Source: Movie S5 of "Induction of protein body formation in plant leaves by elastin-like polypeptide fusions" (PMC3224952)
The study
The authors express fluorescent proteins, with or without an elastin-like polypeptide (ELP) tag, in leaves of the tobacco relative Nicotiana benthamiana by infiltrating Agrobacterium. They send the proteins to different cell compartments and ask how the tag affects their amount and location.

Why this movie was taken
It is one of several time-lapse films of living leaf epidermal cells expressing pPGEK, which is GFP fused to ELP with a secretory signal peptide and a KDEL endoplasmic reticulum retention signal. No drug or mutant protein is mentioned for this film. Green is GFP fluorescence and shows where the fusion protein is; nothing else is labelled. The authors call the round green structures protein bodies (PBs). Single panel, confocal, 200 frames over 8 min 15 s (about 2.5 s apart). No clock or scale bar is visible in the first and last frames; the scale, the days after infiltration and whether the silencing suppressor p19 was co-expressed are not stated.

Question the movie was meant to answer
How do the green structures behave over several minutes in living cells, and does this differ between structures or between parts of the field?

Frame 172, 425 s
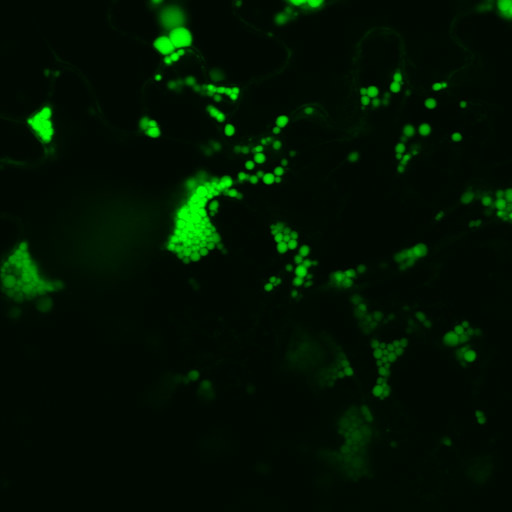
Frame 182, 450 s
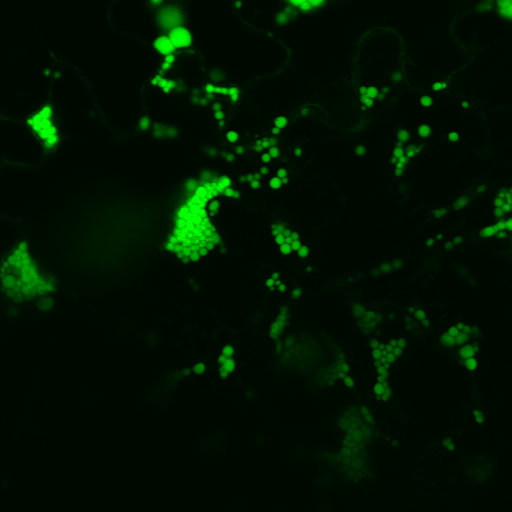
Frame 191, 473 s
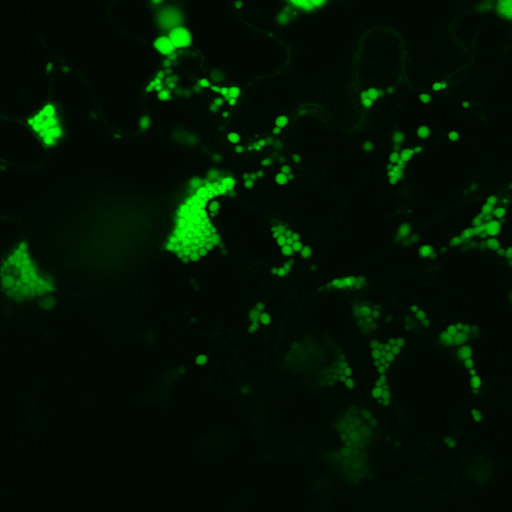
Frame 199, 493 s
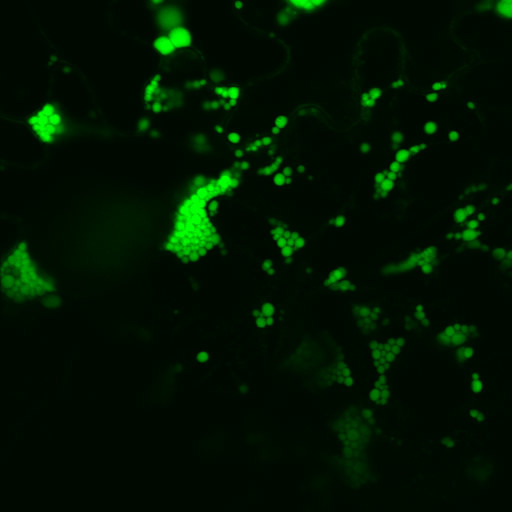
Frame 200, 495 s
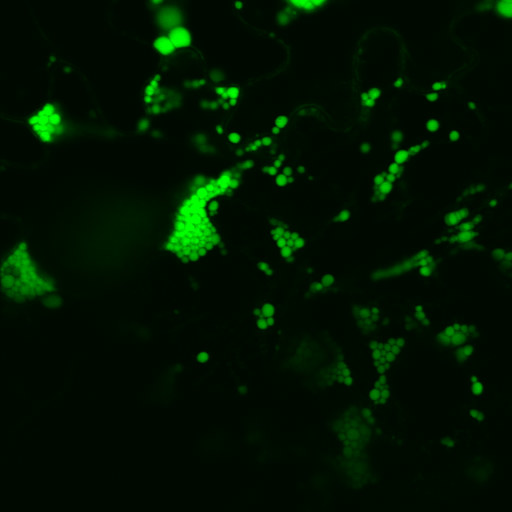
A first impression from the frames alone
A body is left at the still cluster, rests there, and a body later leaves in the opposite direction. Seen: the export stack lies against the cluster at 408-425 s. When the stack departs, one oval body remains at the cluster's edge by 438 s and stays there through 473 s. By 480 s a body there has moved outward, and by 493-495 s one is clear of the cluster, heading back toward the loop, against the direction in which the stack arrived. Inference: clusters may be docking sites where cargo pauses and changes to a track of opposite polarity, not just traps. Identity across the gap before 480 s is likely but not proven.

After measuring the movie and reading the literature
A stored-protein body pauses, then turns back
In one event in a living leaf cell, one protein-filled body was left beside a nearly still cluster by a passing group, waited there about 47 seconds, and then travelled back close to the route it had come by.

What cannot be tested comes first: no actin, ER or polarity label is present, so why this body stopped and turned is unknown, and the event was seen once.

The observation itself holds. In 1 of 1 case followed, a protein body was left at the still central cluster, rested, and went back. The first reader was unsure whether the resting and departing bodies were the same. Viewed in every frame, they are. The body came in from the upper right as one of a five-body stack. By 428 s it had parted from the stack and lay against the cluster. It stayed about 47 s, moving 5 px net, while the other four left down-left. From about 478 s it moved up-right, cleared the cluster by 488 s, and was still travelling when the film ended. Its heading was 179 degrees from its arrival heading, within 10 px of its inward path. Drift was below 1 px and no frames repeat.

The reader suggested that clusters are docking sites where cargo changes to a track of opposite polarity. That mechanism is not shown. Only one of five stack bodies stayed. A large body elsewhere came to rest with no cluster touching it, and the same corridor carried traffic both ways at once. In S4 a trio drifted out and back without a cluster. Neither of two other untreated movies gave a repeat.

One measurement favours attachment. Just before departure, small bodies from a lower group stretched up to the resting body and one left behind it. The cluster's outer member was displaced 5-6 px the same way and then partly returned, while three other members moved 2-3 px or less. Pulling is an inference from this timing.

With latrunculin or a myosin tail, 0 of 680 and 0 of 366 tracks passed the motion threshold. That agrees with the authors that motility needs the motor system, but says nothing about docking.

The source paper reports stop-and-go movement, resting bodies that suddenly accelerate, and bodies jumping onto streaming strands; I found no mention of a return. Organelle turnaround on actin and alternating runs and pauses in this leaf tissue are published, and later work proposes that these bodies move with the ER. I call this one clean example of known two-way, stop-and-go transport. What is new is only its detail: a drop-off at a cluster followed by a return.

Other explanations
1. The cluster is a specific docking site where cargo changes to a track of opposite polarity: about 10%. For: contact during the rest; the outer cluster member is displaced 5-6 px as the body leaves and then partly returns, as if attached. Against: only 1 of 5 stack bodies stayed although the stack lay against the cluster from 396 to 425 s; a large body came to rest with no cluster touching it; no polarity label.

2. The strand or ER sheet reversed its flow and carried the body passively: about 10% as a separate account, overlapping with the best explanation. For: small bodies from the lower group move up-right just before departure and one follows. Against: other members of that group move back up-left at frames 196-200, and other nearby groups still move inward.

3. A different body, from within the cluster or another depth, left: under 3%. It is followed in every frame with 2 px steps or less. The 15% dimming before departure could be a small focus change, but no second body appears.

4. Drift, focus or display artefact: under 1%.

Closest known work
Nearest: PMC3224952 (source; passages read). Same bodies, stop-and-go movement, sudden restart after rest, and actomyosin dependence. Left over: this body's return toward where it came from, and its pause against a cluster.

PMC3953408 (passages read): mitochondria turn around on circular actin bundles in Arabidopsis root hairs; opposite bundle polarity is reviewed. Same kind of reversal; different organelle, cell and geometry, no cluster.

PMC4876836 (passages read): ELP bodies are in and joined to the ER, and the authors propose that they move with it. The passages read describe no reversal.

PMC13680970 (passages read): N. benthamiana epidermal organelles alternate runs and pauses, and indirect effects of one organelle's motion on another are tested. Not protein bodies; no drop-off and return in the passages read.

PMC2504477 (opened; keyword search for bidirectional and reversal gave nothing relevant).

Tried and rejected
A nearest-neighbour tracker jumped at frames 158-159 and lost the body at 197-198; those links rest on pictures and centroids. The first tracking script crashed after the drift check. Registration on the small cluster failed once the body left and was not used as drift. The automatic reversal finder gave 14 tracks here, 8 in S4 and 0 in S6; it includes the present body, but at least some hits look like link errors in crowded areas, so no rate of reversals is given. Only the S4 trio and one group here were checked by eye. A kymograph was used only to find two-way traffic.

